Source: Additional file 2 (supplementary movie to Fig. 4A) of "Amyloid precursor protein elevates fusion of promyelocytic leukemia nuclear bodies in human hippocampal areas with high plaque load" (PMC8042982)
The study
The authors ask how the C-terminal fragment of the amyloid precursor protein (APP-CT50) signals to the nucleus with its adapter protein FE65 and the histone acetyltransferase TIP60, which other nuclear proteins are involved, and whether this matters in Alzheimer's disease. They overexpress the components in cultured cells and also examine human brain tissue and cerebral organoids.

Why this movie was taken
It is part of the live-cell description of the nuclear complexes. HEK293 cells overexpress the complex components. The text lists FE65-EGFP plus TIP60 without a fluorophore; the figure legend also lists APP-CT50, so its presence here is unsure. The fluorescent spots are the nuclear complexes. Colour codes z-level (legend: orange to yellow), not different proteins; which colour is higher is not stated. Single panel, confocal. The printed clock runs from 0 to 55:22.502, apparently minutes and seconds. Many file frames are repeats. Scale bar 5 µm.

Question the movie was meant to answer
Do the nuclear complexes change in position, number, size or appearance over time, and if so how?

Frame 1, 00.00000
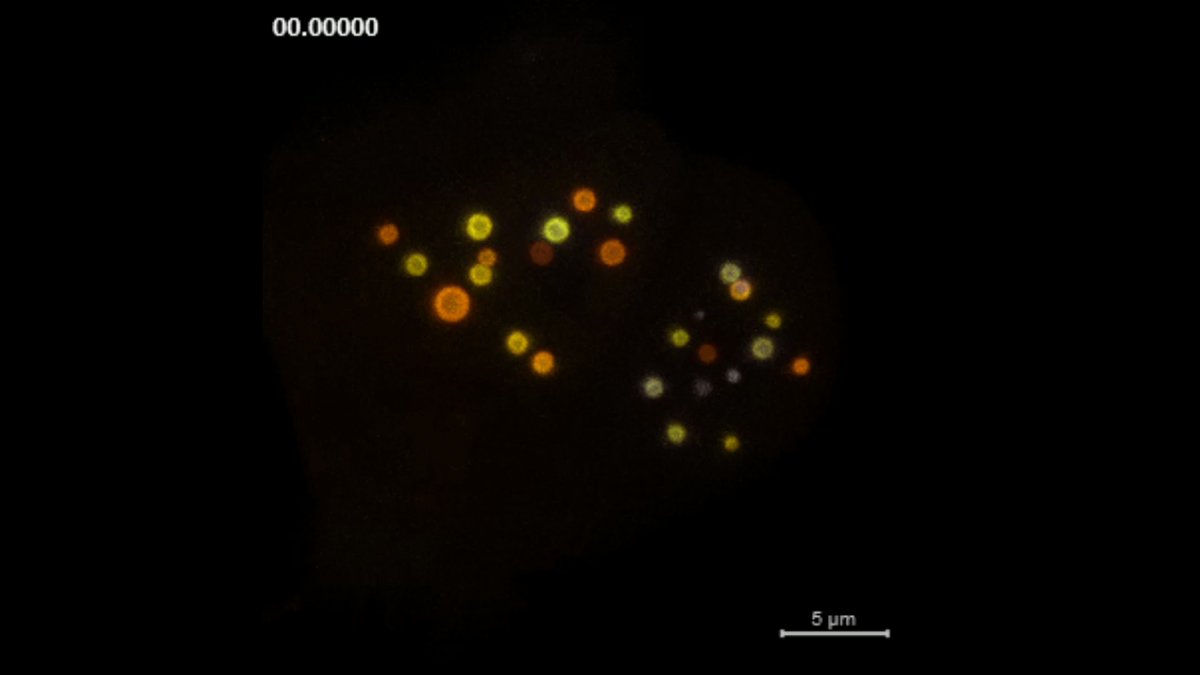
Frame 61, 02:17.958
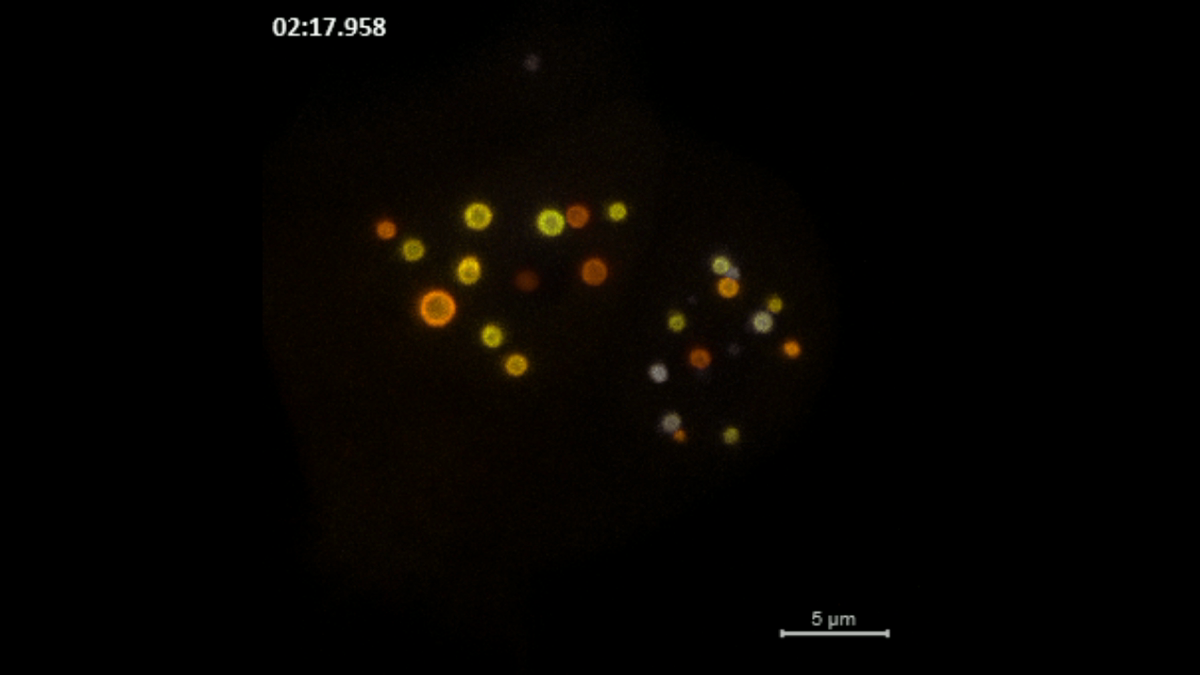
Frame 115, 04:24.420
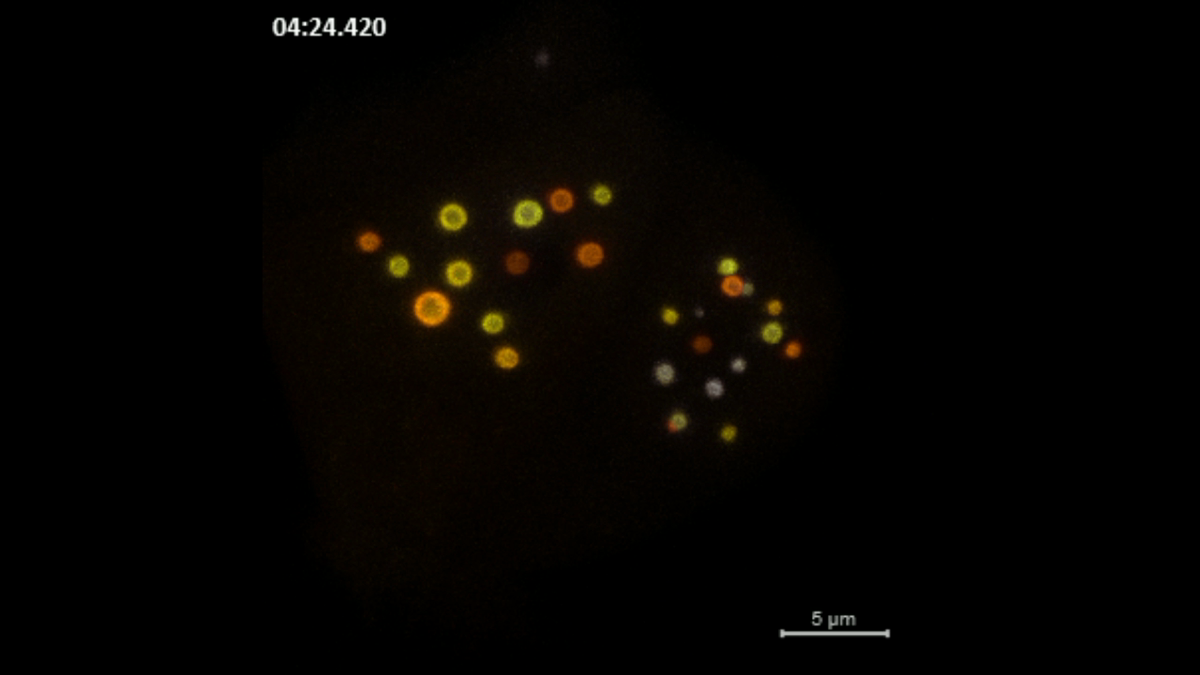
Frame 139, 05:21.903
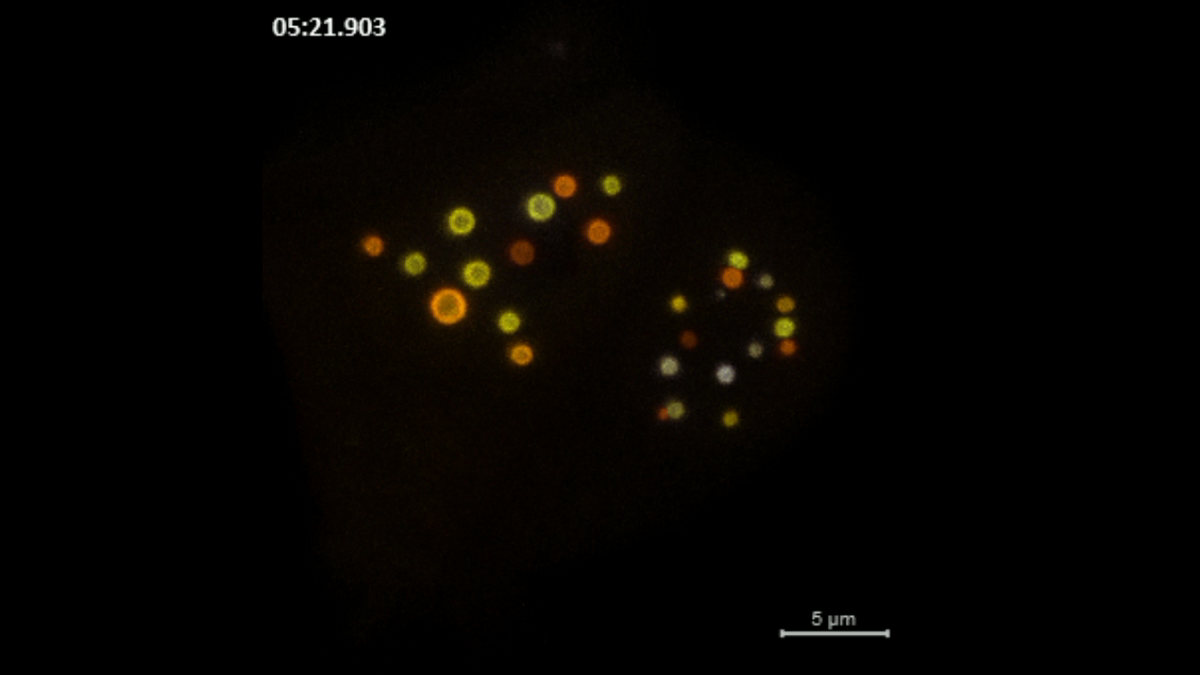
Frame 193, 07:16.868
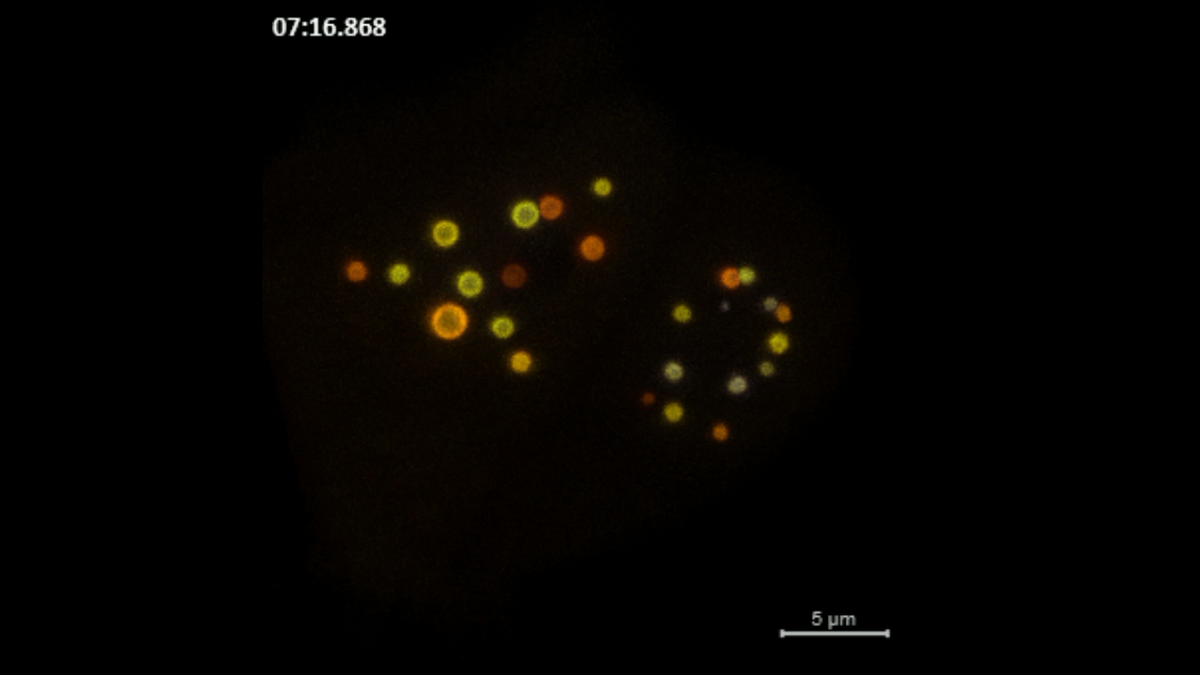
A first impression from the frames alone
FE65 changes from a rim-enriched shell to a filled body. Seen in frames: at the start FE65 is about 1.5 times as bright at the rim as in the core of the largest body. Rim and core are nearly equal by about 30 minutes and stay so at all depths, with outer edges still sharp. Early on the core brightens while the rim does not, which uniform bleaching would not produce. Inference: FE65 may invade a core first filled by another component such as TIP60, the shell may be remodelled, or illumination may change the condensate. An internal change within an hour would mean these complexes mature or exchange layers rather than being fixed spheres.

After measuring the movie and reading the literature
Largest FE65 ring appears to fill in
In one body of one living cell, the largest hollow-looking FE65 ring lost most of its dark centre within about 18 minutes; whether the cavity truly closed or was merely sliced differently in depth cannot be settled from this movie, and other bodies did not follow it consistently.

The test that would decide this cannot be run: mid-plane profiles need raw stacks, and the movie is a colour-coded projection with unknown depth spacing. It shows one cell, without visible TIP60 and at one light dose.

What is seen. FE65 bodies begin as rings. In the largest body (1 of 1) the rim was about 1.6 times as bright as the core, 1.2 by about 18 minutes and 1.06 by about 37 minutes. At first the core brightened from about 124 to 171 while the rim stayed near 200, which fading cannot do. The bright ring moved inward and the apparent radius fell by about a tenth. Most of the early step took about two minutes, frames 221-341, and is visible in plain crops. Clipping and depth colour do not explain it.

What speaks against a general change. Of five other tracked bodies, one changed the same way in those minutes, two gained ring contrast and two hardly changed. Edges did not stay sharp: small bodies widened by about a quarter, mostly after frame 1000. Bodies matched for size, brightness and depth do lose contrast, but before frame 1400 no time trend remains once blur is included. The later loss is therefore best read as blur.

What the largest body may be doing. In a shell model uniform shrinkage is not enough, while a narrower cavity fits ratio and radius. The fit is imperfect: it needs more wall material later and a brighter rim than measured, and a version with fixed wall volume gives too small a body. An unchanged shell cut off-centre by slices 1.1-1.5 µm apart gives nearly the same profile. Short reversible dips of that kind occur, and ratio follows apparent radius. Against this rival, the body later crosses many depth colours and never regains its early radius. I give real narrowing of the cavity in this one body 45%, sampling 35%, optics 15%, light or bleaching 5%.

Cause is untested: invasion of a TIP60 core, exchange of layers and light effects are all open.

The paper shows the movie in Fig. 4A and discusses only movement; Figs 1 and 3 show ring and filled forms in fixed cells, and no passage read reports filling. The nearest opened paper has hollow nuclear and filled cytoplasmic condensates, not one body changing. The remaining novelty is a single unexplained body.

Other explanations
1. Coarse z-sampling plus z-drift of an unchanged shell, about 35%. FOR: 1.1-1.5 µm steps cut off the mid-plane give ratio 1.15-1.33, radius 15.8-16.4 px, rim peak 9-10.5 px, close to the data; reversible dips in ratio with radius (frames 41-161: 1.71, 1.44, 1.70; 18.5, 17.4, 18.3 px); deep orange bodies sharpen while the big one softens. AGAINST: the body crosses many depth colours after frame 300 but its radius never exceeds 16.8 px. Needs raw stacks; not run.
2. Worse optics (focus, aberration, low signal): about 15% for the early step, about 75% for the later decline in the other bodies. FOR: small-body edges widen 27%, mostly after frame 1000; no time trend before frame 1400 once this is included; isotropic shrink to 0.83 plus worse optics gives 1.24 at 15.4 px. AGAINST for the early step: small-body edges nearly constant then.
3. Bleaching or illumination, about 5%. Uniform bleaching keeps the ratio and cannot raise the core; light-driven remodelling is untested.
4. Overlap: disfavoured by sector masking and by crops in which the neighbour lies beside the body (frames 301-401).
5. Clipping: not supported.

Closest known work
- PMC8042982 (source, opened): same bodies, described as rings; filling not described in the passages read.
- PMC11465050 (opened, keyword passages): nearest known of the opened papers. Nuclear poly-PR condensates with hollow centres, cytoplasmic ones not hollow; a difference between places and not a change of one body in time.
- PMC10870063 (opened, keyword passages): spherical coacervates become vesicle-like in vitro, the opposite direction; its introduction cites formation and dissociation of vesicular substructures in protein-RNA mixtures.
- PMC3783399, PMC3715505 (opened, keyword passages): spherical AICD/Fe65/Tip60 nuclear complexes; no time change in rim and core in those passages.
- PMC10275875 (search abstract only, not opened): vacuoles grow and burst in DNA droplets.
Left as new: one FE65 body in a live nucleus whose ring contrast falls from about 1.6 to 1.2 in ~18 min, cause unknown.

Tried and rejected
Tracker in a check returned nothing; replaced in a check. A check failed on a scale-bar error; redone in a check. In a check one seeded body gave no usable rows, body 'a' jumped to the big body after frame 1000, 'b' probably did too, and the big body's own values were biased by neighbours; these were not used. The matched-size decline of other bodies was withdrawn as evidence of general filling after the edge-width check. Conserved-FE65 redistribution was dropped as a claim: the 2D sum changes only 224.8k to 206.9k by frames 501-800, but a maximum projection does not measure content. Z-sampling could not be rejected.

